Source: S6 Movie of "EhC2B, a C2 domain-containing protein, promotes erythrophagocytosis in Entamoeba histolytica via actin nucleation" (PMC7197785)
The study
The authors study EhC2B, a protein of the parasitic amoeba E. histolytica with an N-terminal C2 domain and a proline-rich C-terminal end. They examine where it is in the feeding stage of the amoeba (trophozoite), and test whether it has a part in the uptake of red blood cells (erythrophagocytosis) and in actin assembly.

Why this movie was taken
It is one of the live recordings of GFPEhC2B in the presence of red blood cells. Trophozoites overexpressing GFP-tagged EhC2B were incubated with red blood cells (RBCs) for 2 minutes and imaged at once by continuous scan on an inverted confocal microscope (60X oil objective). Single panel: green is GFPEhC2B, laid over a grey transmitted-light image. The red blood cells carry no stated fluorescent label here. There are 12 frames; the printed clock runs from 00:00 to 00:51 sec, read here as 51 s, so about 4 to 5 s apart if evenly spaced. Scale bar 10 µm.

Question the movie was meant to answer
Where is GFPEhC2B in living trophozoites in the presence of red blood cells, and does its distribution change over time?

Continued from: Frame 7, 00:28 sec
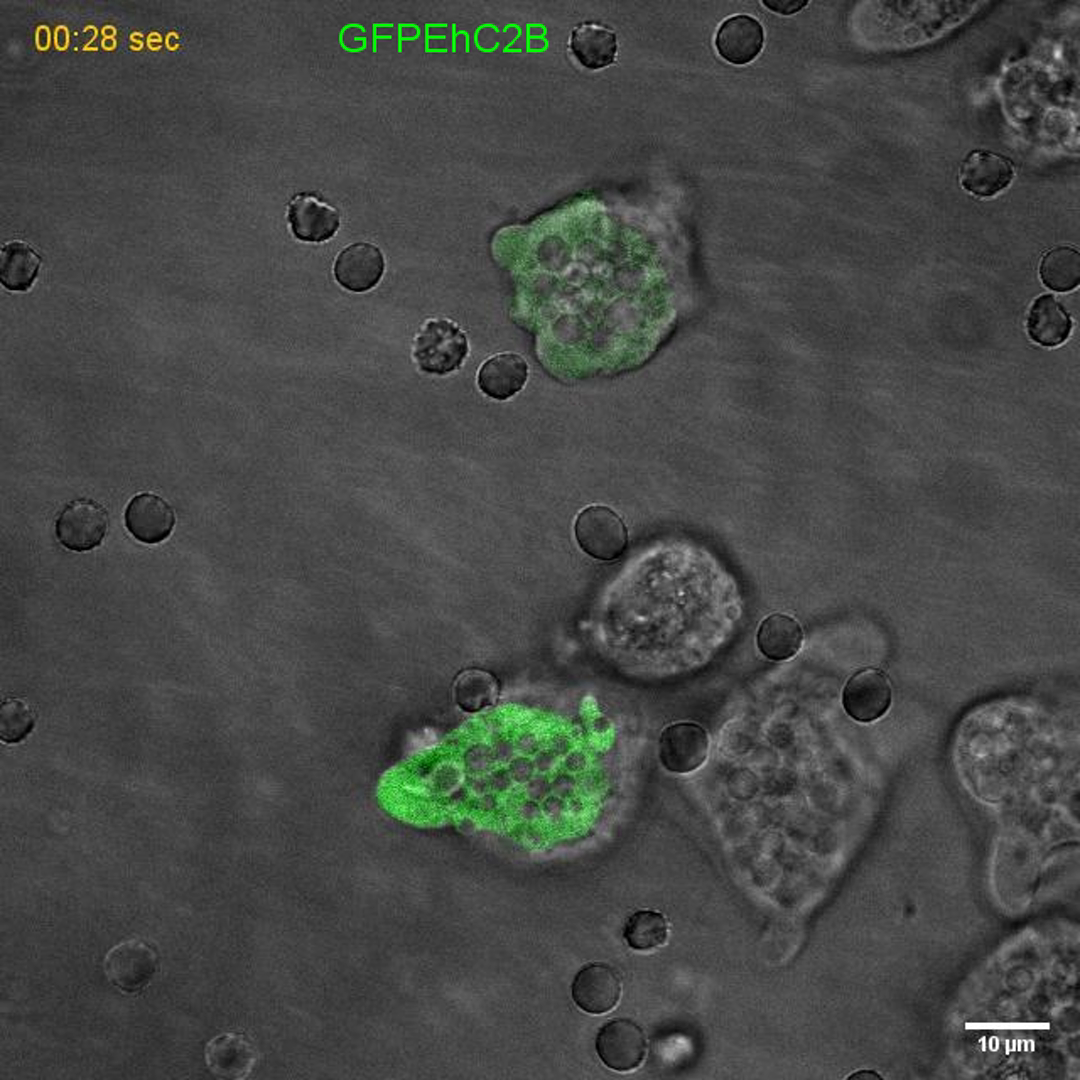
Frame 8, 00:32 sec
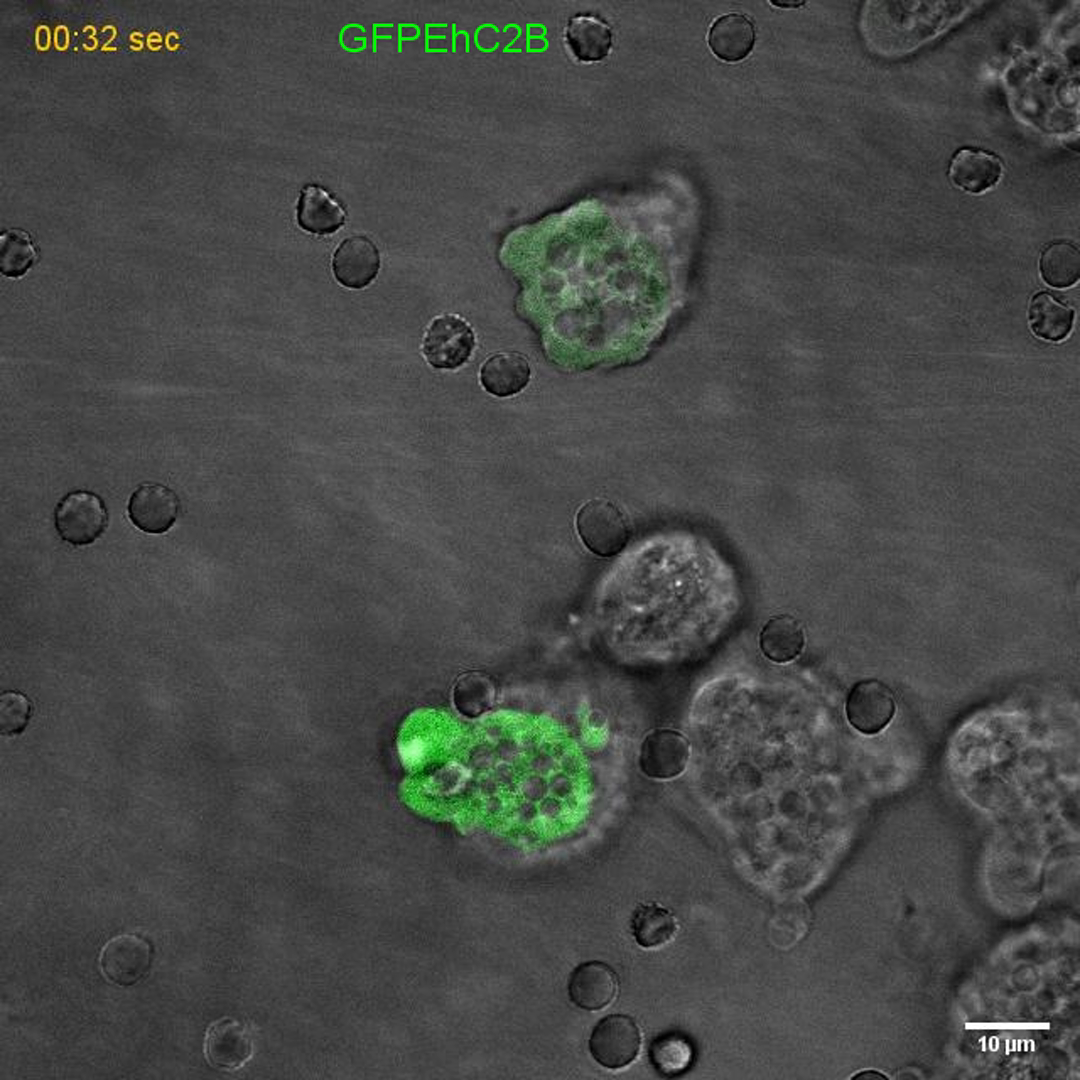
The bright trophozoite has thrown out a second front: a rounded, vacuole-free lobe about 7-8 µm across swelled beside the old tip within five seconds while that tip drew back about 2-3 µm. Such a fast, smooth bulge suggests a bleb, cytosol forced out by contractile pressure where the cortex gave way. GFPEhC2B spreads through it without a membrane line, about 1.2 times as bright as the old tip and 1.4 times as bright as the best vacuole-poor cytosol of the body, even away from the white spot where the refractile body adds transmitted light. That modest excess could be EhC2B gathering in a new protrusion, or simply cytosol with fewer small organelles; without a free-GFP reference the two cannot be separated.

A cleft now separates the two lobes and points toward the pale-rimmed vacuole. It may be medium trapped between adjoining lobes, or the old slit reopening, which would weaken my suggestion that it sealed; it does not settle what the vacuole contains.

The touching red cell now sits in the notch behind the new lobe. That could be an early cup, but no brighter GFPEhC2B line follows the contact. The unlabelled neighbour's tail finger again looks like a round knob.

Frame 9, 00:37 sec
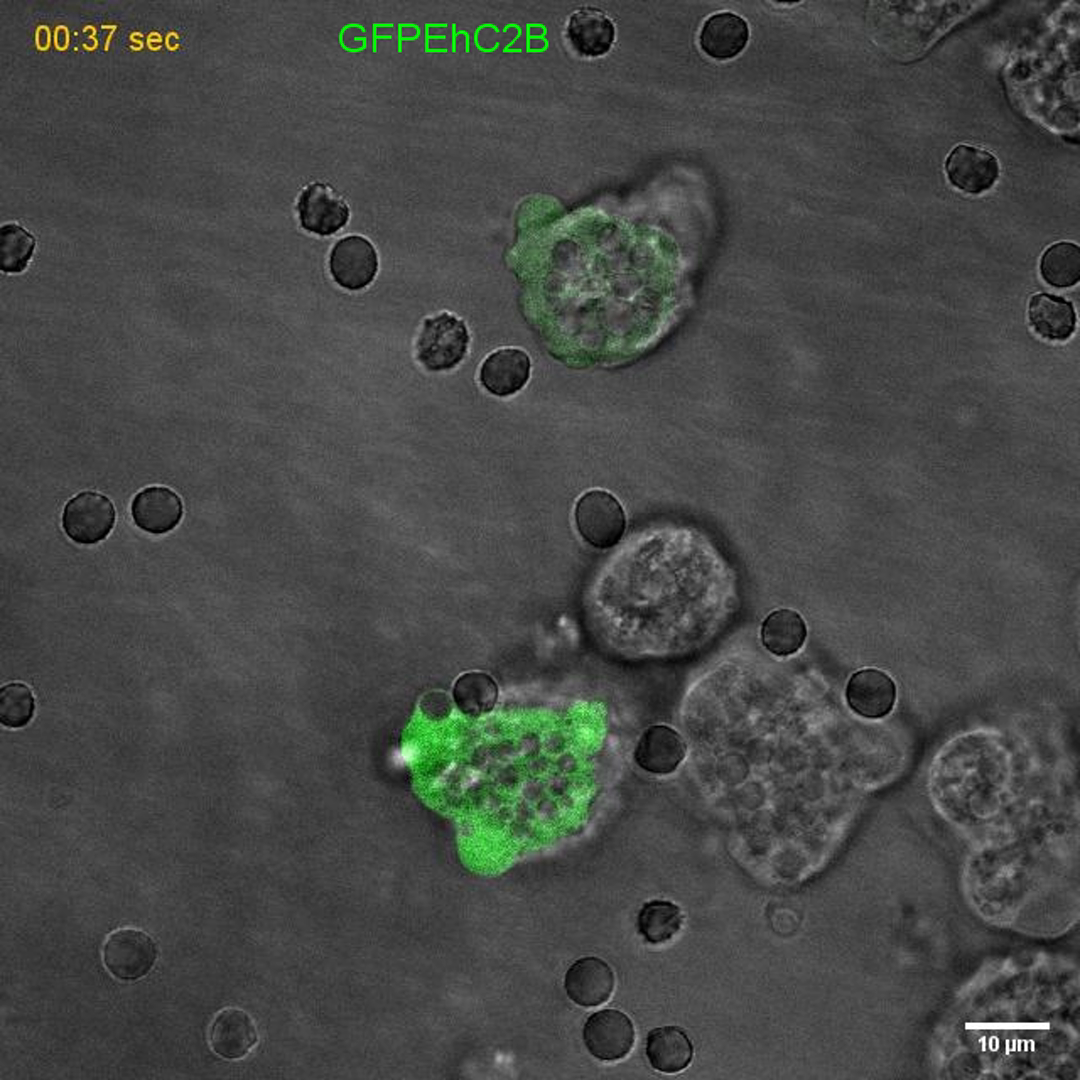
The bright trophozoite has shifted its outflow again. A smooth, vacuole-free lobe about 7 µm wide now bulges from the side that was nearly flat, while the two front lobes have merged and closed their cleft. Contractile pressure probably drives cytosol out wherever the cortex weakens. GFPEhC2B fills both fresh lobes evenly, up to about 1.4 times as bright in the front lobe and slightly less in the side lobe as in vacuole-poor body cytosol, without contact with a visible red cell at the side lobe. The rear finger has also broadened into the body. The whitest spot now sits partly outside the cell, confirming that a refractile body inflated the apparent enrichment there.

Beside the touching red cell, a dark round body about 4 µm across has appeared, nearly as dark as that red cell and outlined by a very thin GFPEhC2B rim. It may be a cup around a small or tilted red cell, the best candidate so far, or a fresh clear bleb or an edge vacuole. The rim is less than a tenth as bright as the adjoining cytosol, so the protein is not enriched there; filling with GFPEhC2B would favour a bleb.

The dimmer expressing cell blebs too, and the unlabelled neighbour's tail knob looks detached, at least in this plane.

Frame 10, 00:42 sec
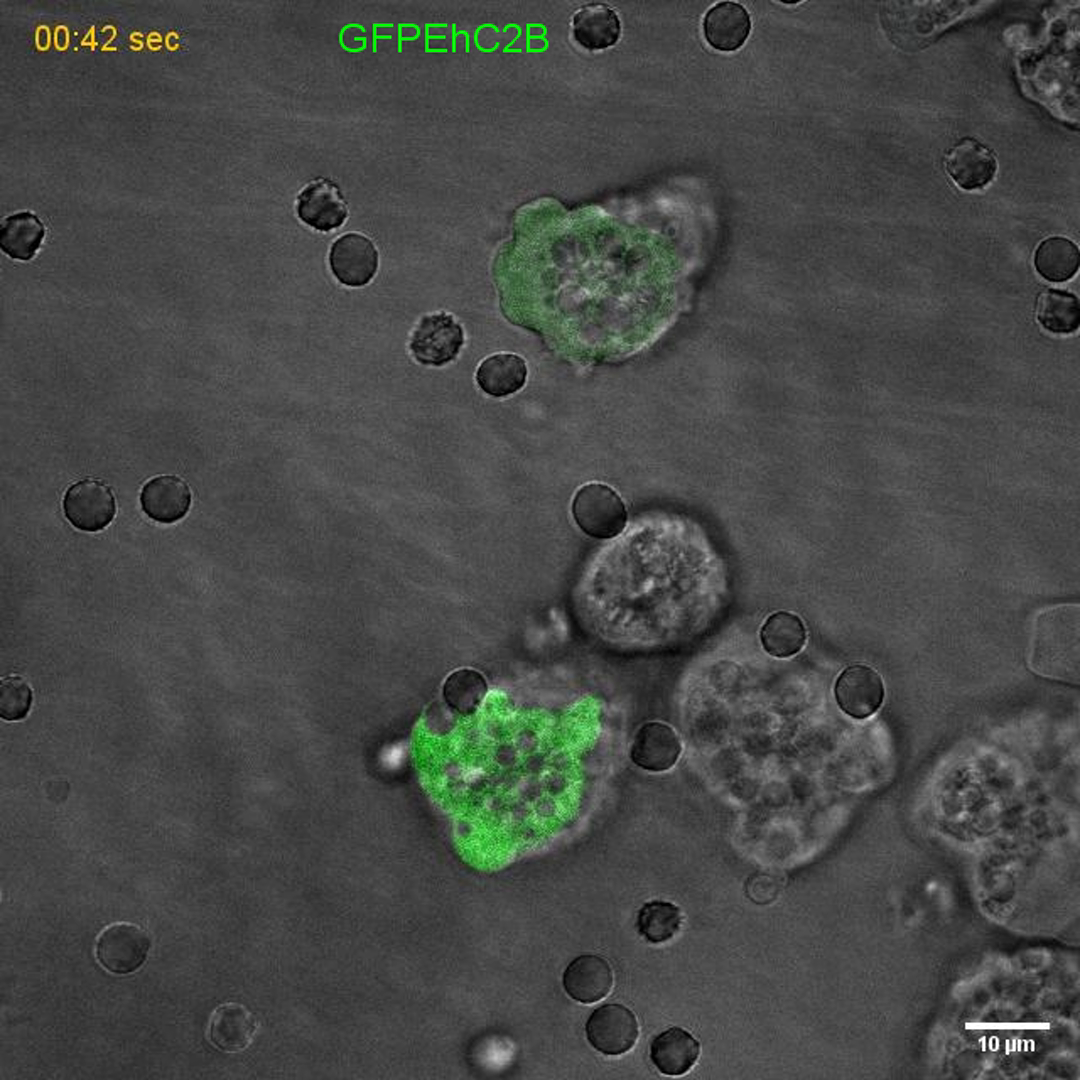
The bright trophozoite is moving cytoplasm up both sides of the touching red cell. A new GFPEhC2B-filled bump about 3 µm wide has risen on its far flank, and the red cell now sits in a shallow notch. This may be the first stage of a cup, but the bump could equally be another bleb, since the bump and the contact line are no clearly brighter than the nearby cytosol.

Beside it, the dark round body sits lower in the cell margin and has lost its thin outer rim without filling with GFPEhC2B, which weakens the fresh-bleb reading. It is now as pale as the medium and clearly paler than the touching red cell, so an edge vacuole or a haemoglobin-poor red cell fits better, unless it has partly left the focal plane.

The side lobe persists, and a small vacuole now lies at its base, suggesting granular cytoplasm is entering the cleared bulge. Both recent lobes remain slightly brighter in GFPEhC2B than other vacuole-poor cytosol. The dimmer cell's bleb has likewise spread into a broad, evenly labelled lobe. The refractile body has fully separated from the cell, and no bright GFPEhC2B cap remains where it touched.

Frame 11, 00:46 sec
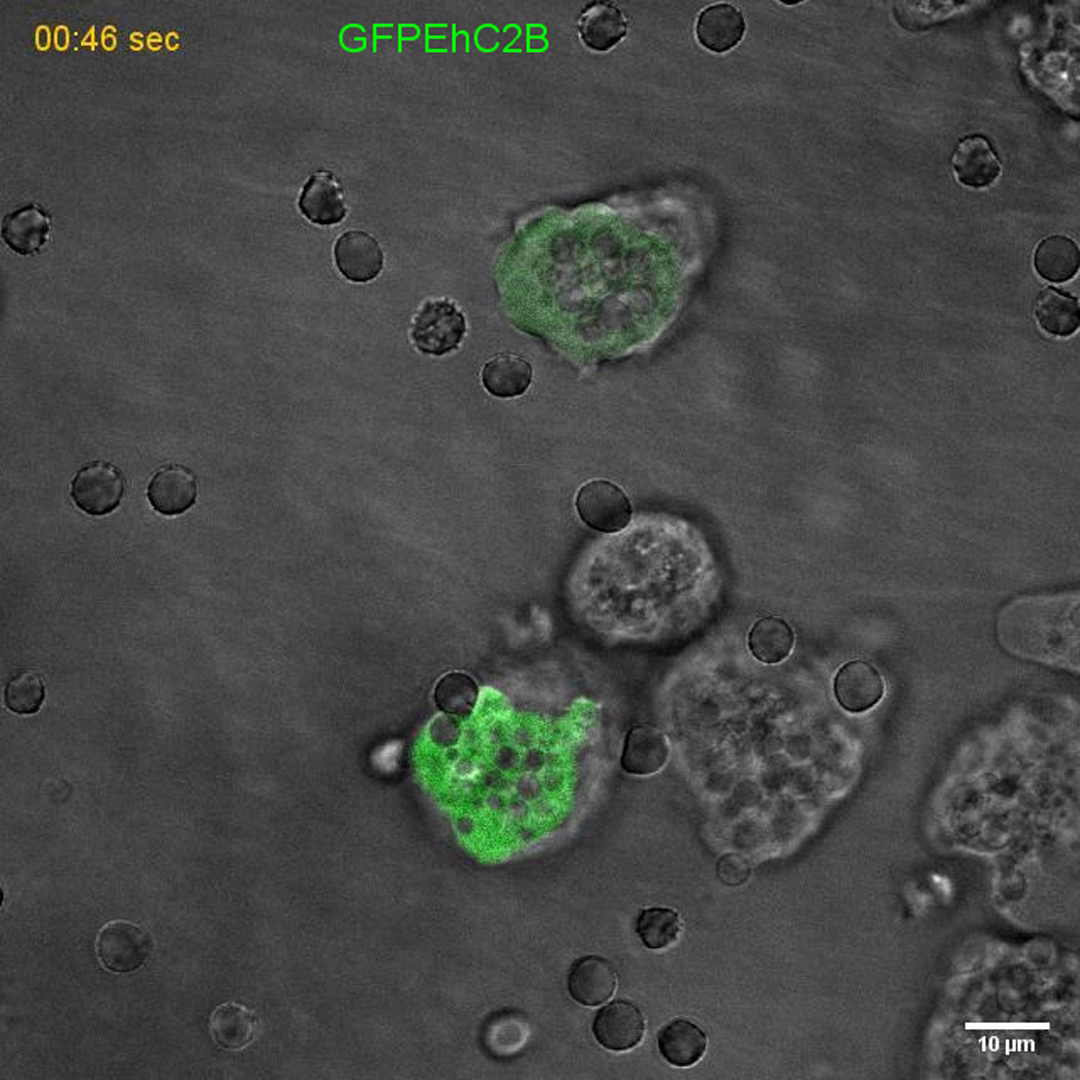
The bright trophozoite has drawn the dark round body beside the red cell into its cytoplasm. It was open at the margin four seconds ago; now it sits 1-2 µm deeper, and GFPEhC2B borders almost all of it, including a thin strip on the outer side. It could be a small or tilted red cell whose cup has just closed, or an edge vacuole moving inward. The strip is about a quarter as bright as nearby cytosol, so neither closure nor recruitment is shown.

The flanking bump now rises slightly higher along the red cell, while that cell's outer side stays free. Its edge looks brighter mainly in transmitted light, and GFPEhC2B there does not exceed the cytosol.

Elsewhere blebbing subsides: the side lobe draws back slightly, vacuoles crowd nearer the front margin, and the dimmer cell smooths its bumpy edge, as expected when the cortex re-forms. As the front lobe settles, its GFPEhC2B falls back to the level of other vacuole-poor cytosol, while the side lobe keeps only a slight excess. Either protein leaves the older protrusions or ordinary granular cytoplasm refills them. The rear finger has narrowed; because the pale cell body extends beyond the labelled area around it, it may be partly a slice through a broader surface.

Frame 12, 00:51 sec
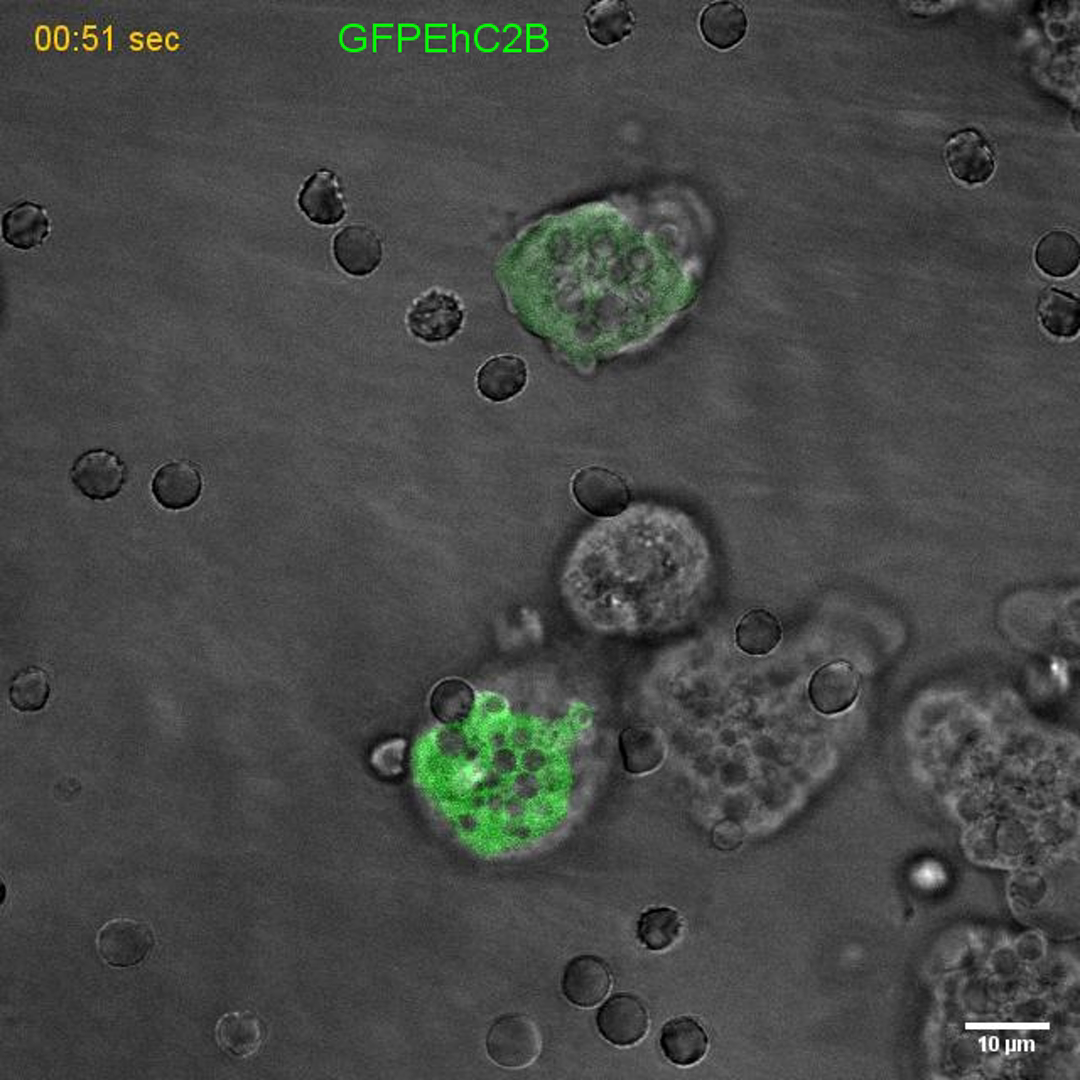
The bright trophozoite now holds a small pale space, about 1-2 µm across, in both the bump beside the red cell and the tip of the rear finger, each ringed by GFPEhC2B. These may be vacuoles carried into the protrusions, or tiny fluid-filled cups cut across. Both are too small for an intact red cell, and the finger touches none, so the rings do not mark red-cell uptake. Free red cells also change appearance, so a focus shift could have exposed them.

The dark round body has a thicker GFPEhC2B layer on its outer side, consistent with further inward movement, but it has no distinct coat. The touching red cell is still not enclosed. An unlabelled neighbour has pushed out a broad clear lobe, probably another bleb.

Over 51 seconds, GFPEhC2B mostly follows the cytosol into shifting protrusions, with a modest, passing excess in the newest lobes that has now evened out. The labelled slice of the cell is little more than half as large as at 14 seconds, because the cell rounds up, the plane shifts, or both. This recording shows neither an unambiguous red-cell uptake nor clear cup enrichment, so it cannot exclude recruitment during a true phagocytic event.

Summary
*E. histolytica* trophozoites feed by binding red cells and wrapping them in actin-driven cups, and they move by actin-driven pseudopods and pressure-driven blebs. At 0 s, the brightest trophozoite held GFPEhC2B throughout its cytosol, excluded from many vacuoles. From 4 to 14 s, cytoplasm enclosed an elongated pocket, about 8 by 3 µm, at its front; at 4 s it was as dark as the free red cells. By 23–28 s it was a slit and a round vesicle, partly perhaps because the optical plane shifted. This may be squeezed or nibbled prey, or fluid. A front lobe swelled at 32 s and a side lobe at 37 s. Both were smooth, vacuole-free and filled with GFPEhC2B, so probably blebs. By 46–51 s the labelled slice was rounder and smaller. One red cell pressed against it from 28 s and gained a GFPEhC2B-filled bump on one flank from 42 s, but was not enclosed. Beside it, a dark round body, prey or vacuole, moved inward between 37 and 51 s.

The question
The movie answers this partly. In living trophozoites, GFPEhC2B lies mainly in the cytosol, is excluded from vacuoles and fills protrusions as they form. Its distribution changes within seconds, largely because cytoplasm moves. The new lobes at 32–42 s were also modestly brighter, about 1.2–1.4 times vacuole-poor cytosol elsewhere, and this evened out by 46–51 s. That fits brief enrichment in new protrusions, but also cytosol with fewer organelles. Around the pocket at 9–14 s GFPEhC2B was no stronger than flank cytosol, and the cap at 4 s owed much of its brightness to a refractile body. Around the dark body (37–46 s) the rim was weaker than the cytosol. With no labelled prey, cytosolic control or definite uptake, recruitment to phagocytic cups is neither shown nor excluded here, and actin assembly is not tested.

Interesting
1. The elongated pocket closed and shrank to a round vesicle within about 15 s (9–23 s). In another recording of this study (S4 Movie) a red cell drawn into a similar pocket also rounds up inside, so uptake of deformed or nibbled prey is as plausible as macropinocytosis or a trapped cleft. I am unsure of both contents and sealing. Labelled red cells, fluid dextran, a membrane dye and fast z-stacks would test it.

2. Smooth lobes appeared within five seconds, the side lobe away from visible red cells, and unlabelled neighbours made similar ones. This suggests pressure-driven blebbing that needs neither prey nor detectable GFPEhC2B. I am fairly sure of blebbing, but untagged EhC2B could still contribute. Imaging actin and membrane, inhibiting myosin II, and knocking down EhC2B would separate these; free GFP would show whether the lobes' extra brightness is specific.

3. The touching red cell stayed unenclosed for over 20 s while a flank rose beside it. Uptake may stall after attachment, or this may be adhesion beside a bleb. I am unsure, since one plane could miss a cup. Labelled red cells, an actin marker, free GFP as a cytosolic reference and longer z-stacks would decide, and would show whether GFPEhC2B enriches at contact.

